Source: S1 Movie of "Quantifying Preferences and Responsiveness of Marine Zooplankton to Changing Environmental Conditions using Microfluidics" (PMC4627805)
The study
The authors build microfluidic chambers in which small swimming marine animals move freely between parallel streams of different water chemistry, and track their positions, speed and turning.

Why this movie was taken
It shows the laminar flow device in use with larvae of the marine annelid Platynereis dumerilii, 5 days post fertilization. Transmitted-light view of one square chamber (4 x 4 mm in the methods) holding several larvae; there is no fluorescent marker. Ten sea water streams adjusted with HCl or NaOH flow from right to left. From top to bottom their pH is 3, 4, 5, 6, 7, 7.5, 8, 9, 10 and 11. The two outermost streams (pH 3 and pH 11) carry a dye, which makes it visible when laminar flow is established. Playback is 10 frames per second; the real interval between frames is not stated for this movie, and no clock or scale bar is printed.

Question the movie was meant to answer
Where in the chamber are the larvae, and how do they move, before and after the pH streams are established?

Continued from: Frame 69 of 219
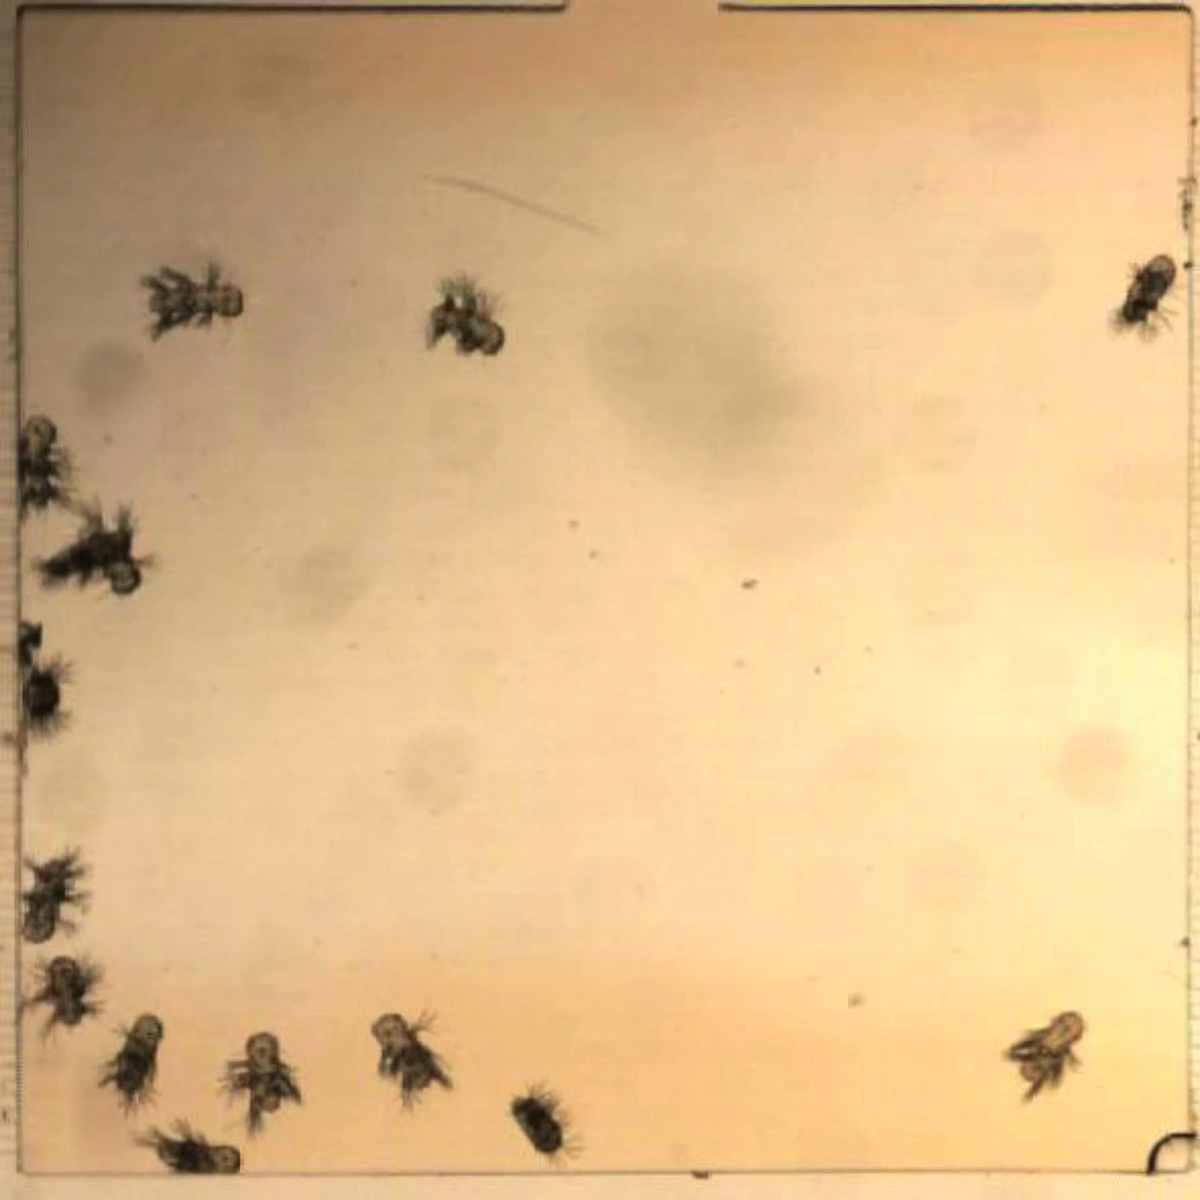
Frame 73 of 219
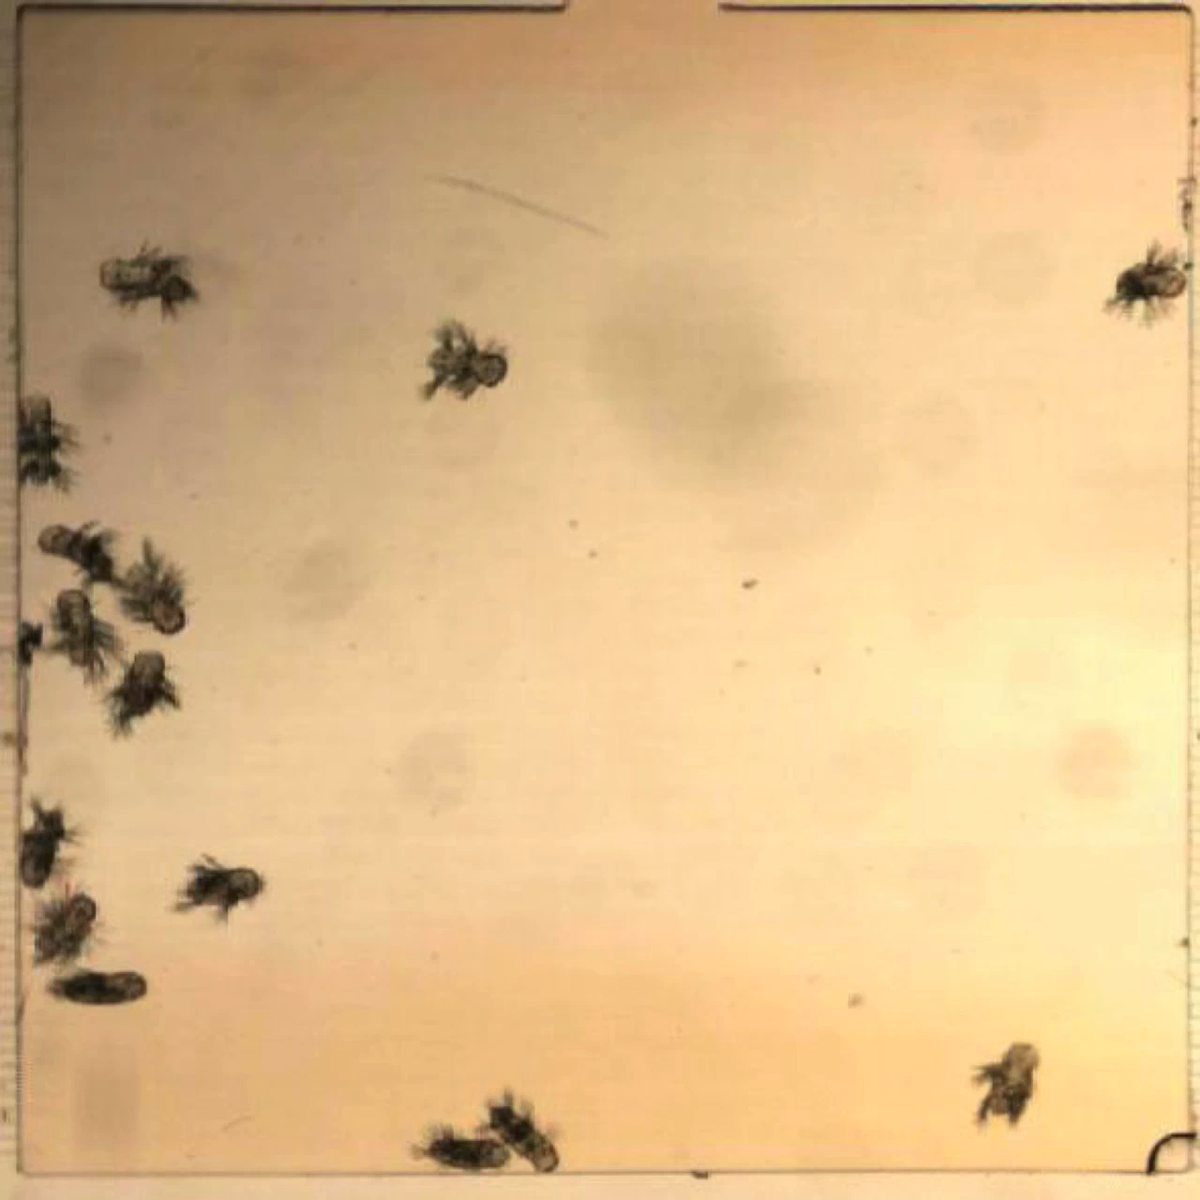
The larvae empty much of the lower dye band almost at once, falling from about six inside it to about three as the interval opens. The three that had faced inward leave the alkaline tint: one climbs to join the mid-height group, and the others also end higher up. They move mostly with chaetae splayed, so cilia are probably still beating in this posture. The climbing larva also slides downstream while facing inward or upstream, as expected if slow swimming combines with flow.

This is the best evidence for alkali avoidance so far. The band is well established, and its inner edge advances slightly toward mid-chamber as they go, but they climb much farther than that edge moves, so sideways flow alone is a poor explanation. Against it, six larvae had tolerated the band while it formed, and one larva follows the lower wall upstream until it meets another, and both remain there. The larva near the lower upstream corner first slips downstream, folds its chaetae and returns to the wall, then splays and lifts away again.

Elsewhere, the upper open-water larva nearly holds station facing upstream, its effort perhaps balancing the flow, while its downstream neighbour reverses heading.

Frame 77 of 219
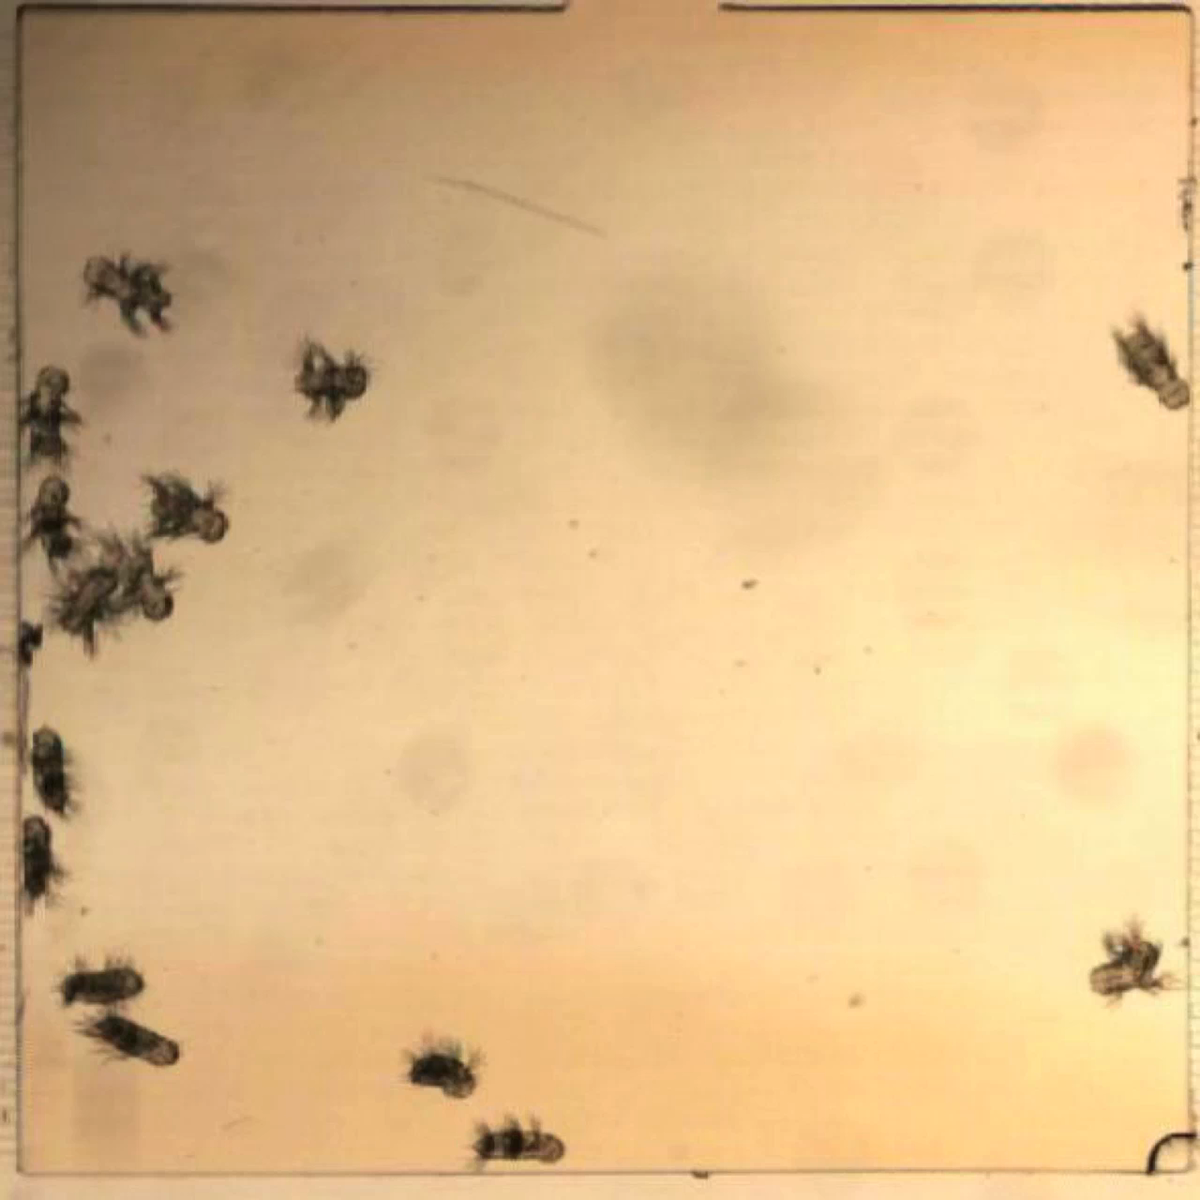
The larvae still move in and out of the alkaline lower band, which weakens the case for avoidance by every animal. Near the downstream wall, one larva slides downstream, turns head-down and moves back toward the tint. It joins the larva already there, and both end facing upstream, while two neighbours climb the wall head-first. The band is as strong as when several larvae left it, so these returns are made into dyed water. Individual exploration explains this mixture better than a fixed shared response.

Switching between cruising and slowing continues. A larva from the mid-height group briefly swims inward and upward, then splays and loses most of its speed. Near the lower upstream corner, another folds its chaetae, runs to the upstream wall, then splays and turns back. The upper open-water larva no longer holds station: it slides tail-first downstream while mostly facing upstream, so its cilia have probably weakened or stopped. The paired lower-wall larvae separate; one lifts away and slips downstream, while the other stays by the wall and edges upstream.

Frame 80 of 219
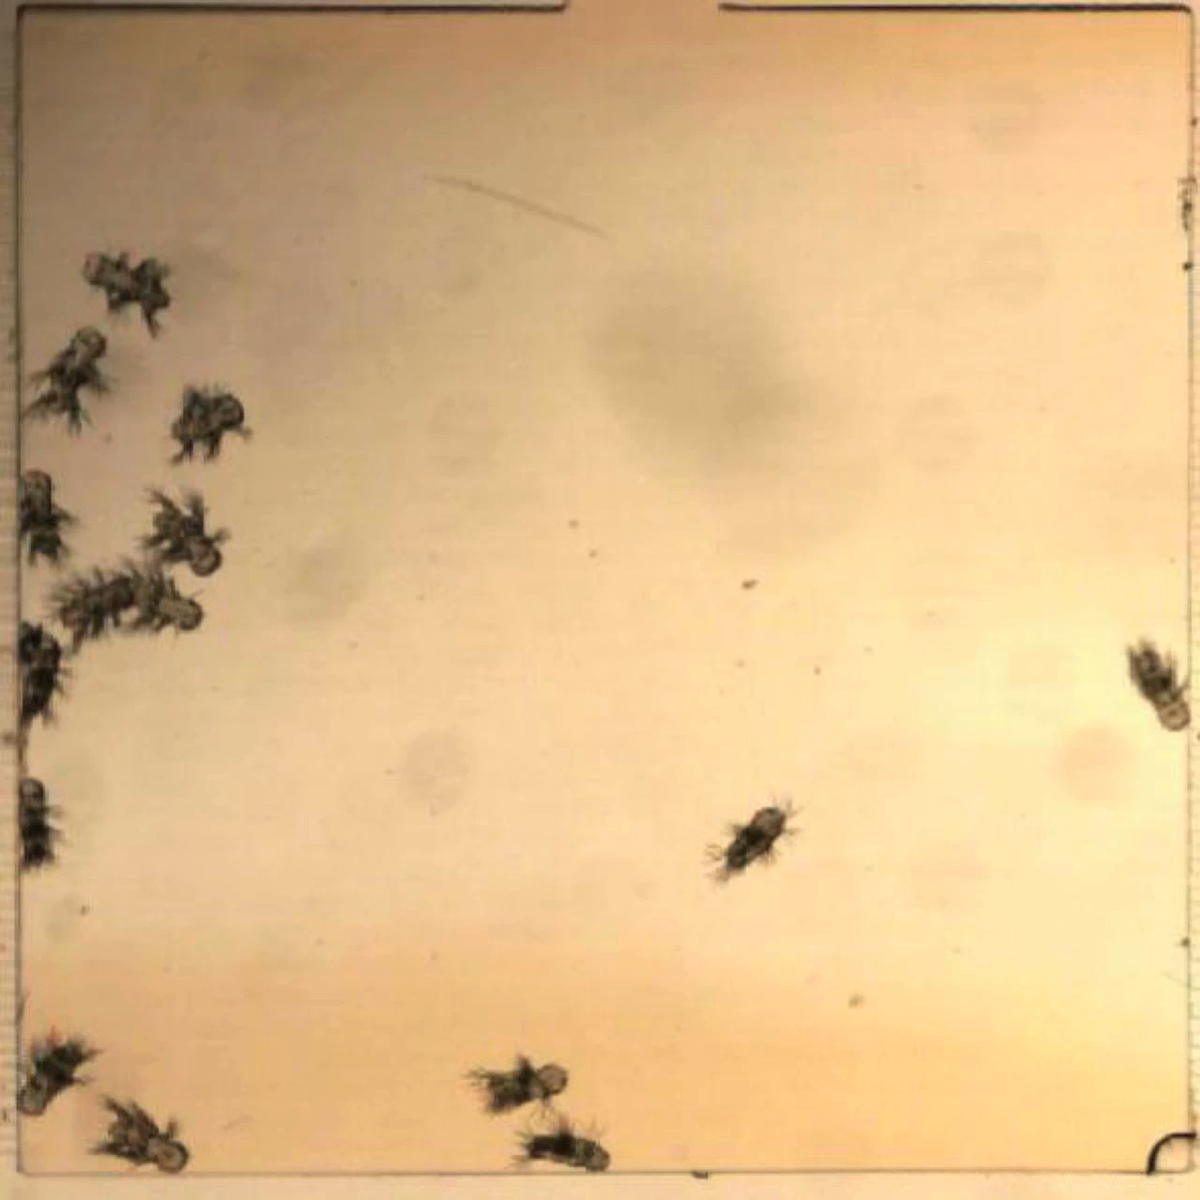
The larvae show no common escape from the tinted lower margin, which weakens the alkali-avoidance idea further. The two near the lower downstream corner, last seen facing upstream, bend and turn sharply, probably with trunk muscles, and move deeper into the tint; one ends head-first toward the corner, the other toward the lower wall. The recently separated lower-wall pair also reunites, as the straying larva turns back toward the wall and gains ground upstream.

Other larvae leave lower positions, so movement in both directions still fits individual exploration. The one near the lower upstream corner swims head-first downstream and upward in a fast burst, then slows, turns back toward the flow and spreads its chaetae. At the upstream wall, another descends head-first along about a quarter of the chamber, so it is actively swimming across the flow axis.

The upper open-water larva keeps drifting tail-first but slows near the downstream group, perhaps through renewed ciliary effort or weaker local flow.

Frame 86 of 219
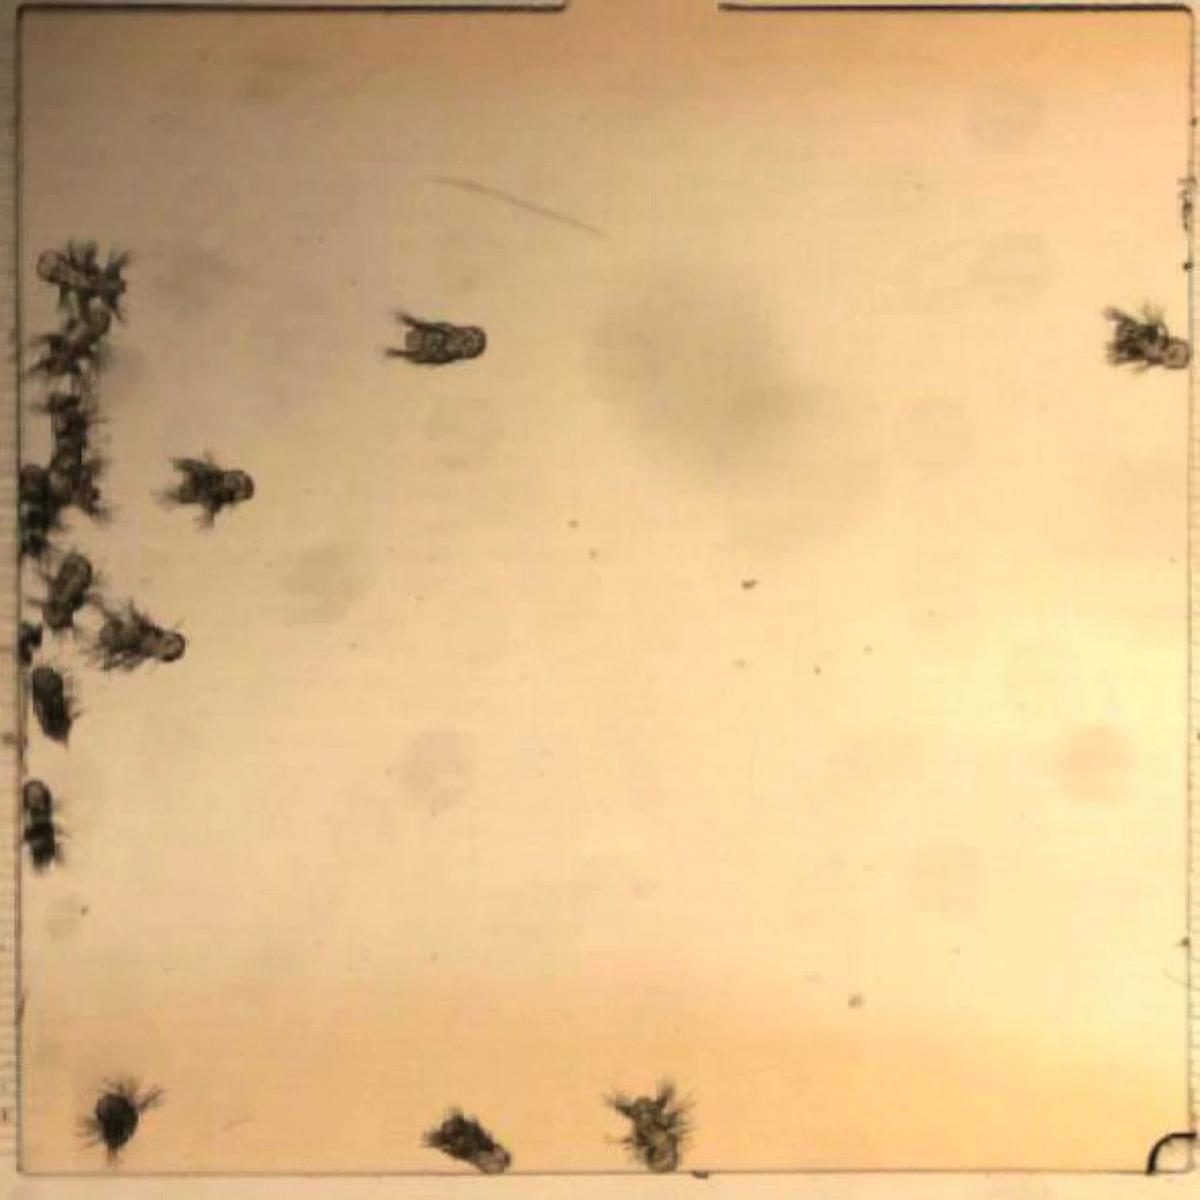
The larvae keep trading swimming effort against the flow, and one now appears to balance it. The larva in lower open water climbs with its chaetae splayed and is then carried far downstream. It turns upstream and nearly holds station while progressively folding its chaetae. Folding therefore need not bring quick progress across the chamber: its cilia are probably beating hard just to offset the current.

The larva near the upstream wall first slips back, then folds, swims head-first across roughly a third of the chamber's height and splays on regaining the wall. Along the lower margin, one corner larva also folds to run upstream, then slows. The reunited pair separates: one climbs to the downstream group, while the other runs upstream, slips back and ends with its head at the lower wall.

Three larvae remain in the lower tint, and one that briefly climbed upward there sank back. The alkaline band has stopped strengthening, so these animals are in dyed water; but the six of frame 69 have not returned. Individuals tolerate the band while fewer use it. The downstream group packs closer to its wall, probably through flow and contact.

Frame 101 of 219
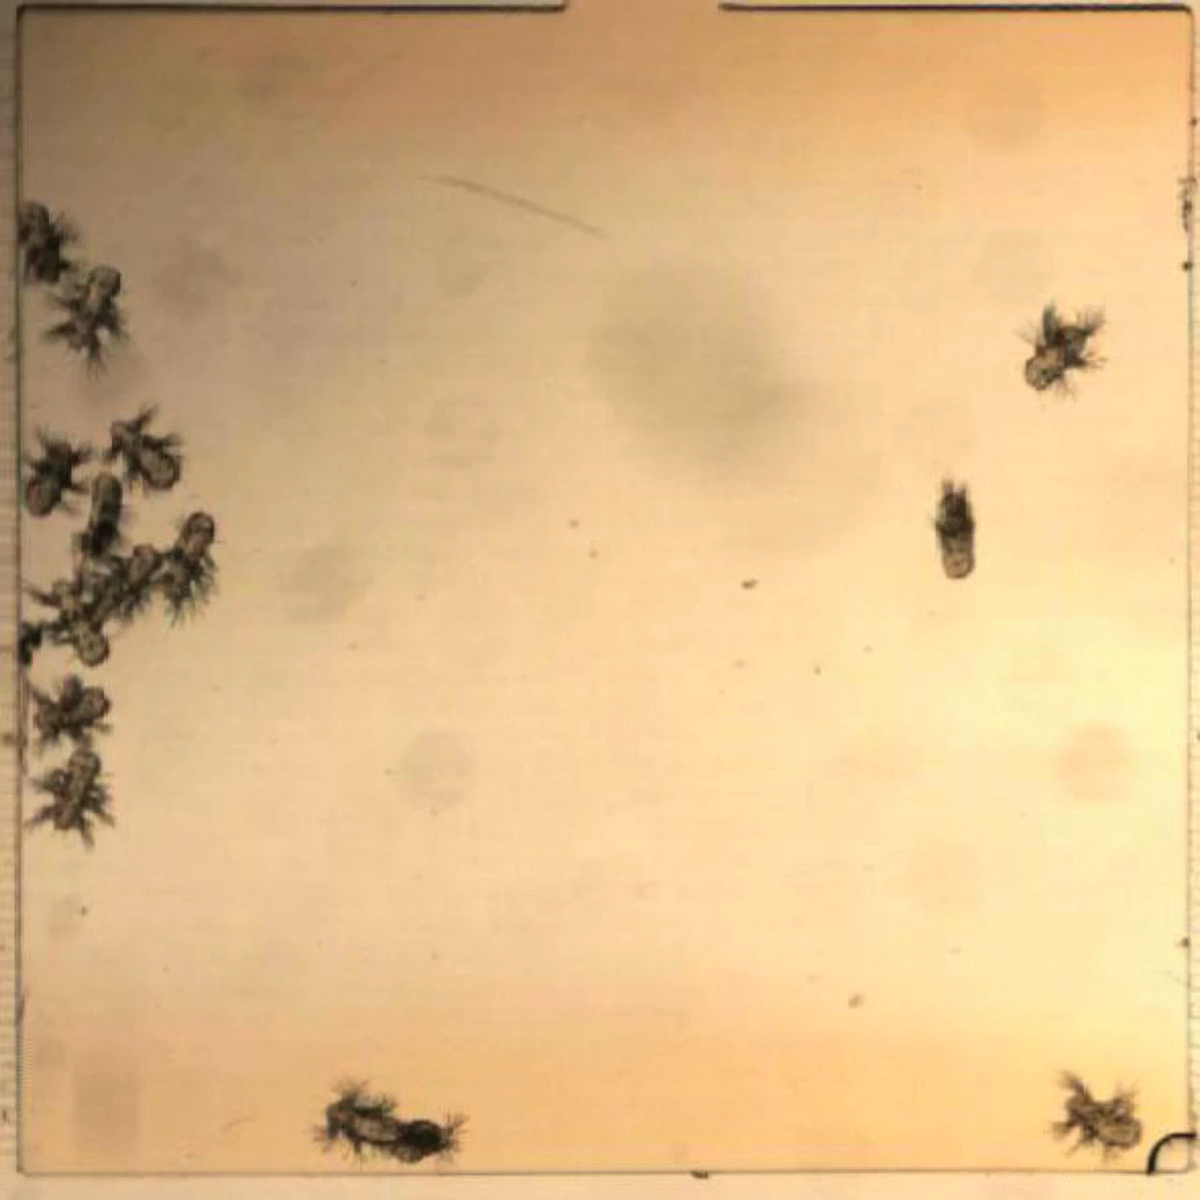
The larvae still move by alternating bursts of swimming with slowing. The upper open-water larva that had held station upstream with folded chaetae now accelerates, covering roughly half the chamber to reach the upstream side, where it splays and turns. Its folding may therefore have marked the build-up to a cruise rather than sustained effort that only balanced the flow. The upstream-wall larva descends head-first, and by the end one slender larva points across the flow axis there, so larvae are actively crossing between streams.

Near the downstream wall, most animals splay and many turn inward, but they remain loosely packed; one that had ventured out falls back into the group.

Along the lower wall, one larva crosses to the upstream corner while another slips downstream, meets its neighbour, and both later work upstream in contact. The alkaline band is steady, and three larvae stay within it. The acid band strengthens and widens toward mid-chamber at the end, but the upper margin was empty before its dye arrived, so its emptiness does not demonstrate avoidance.

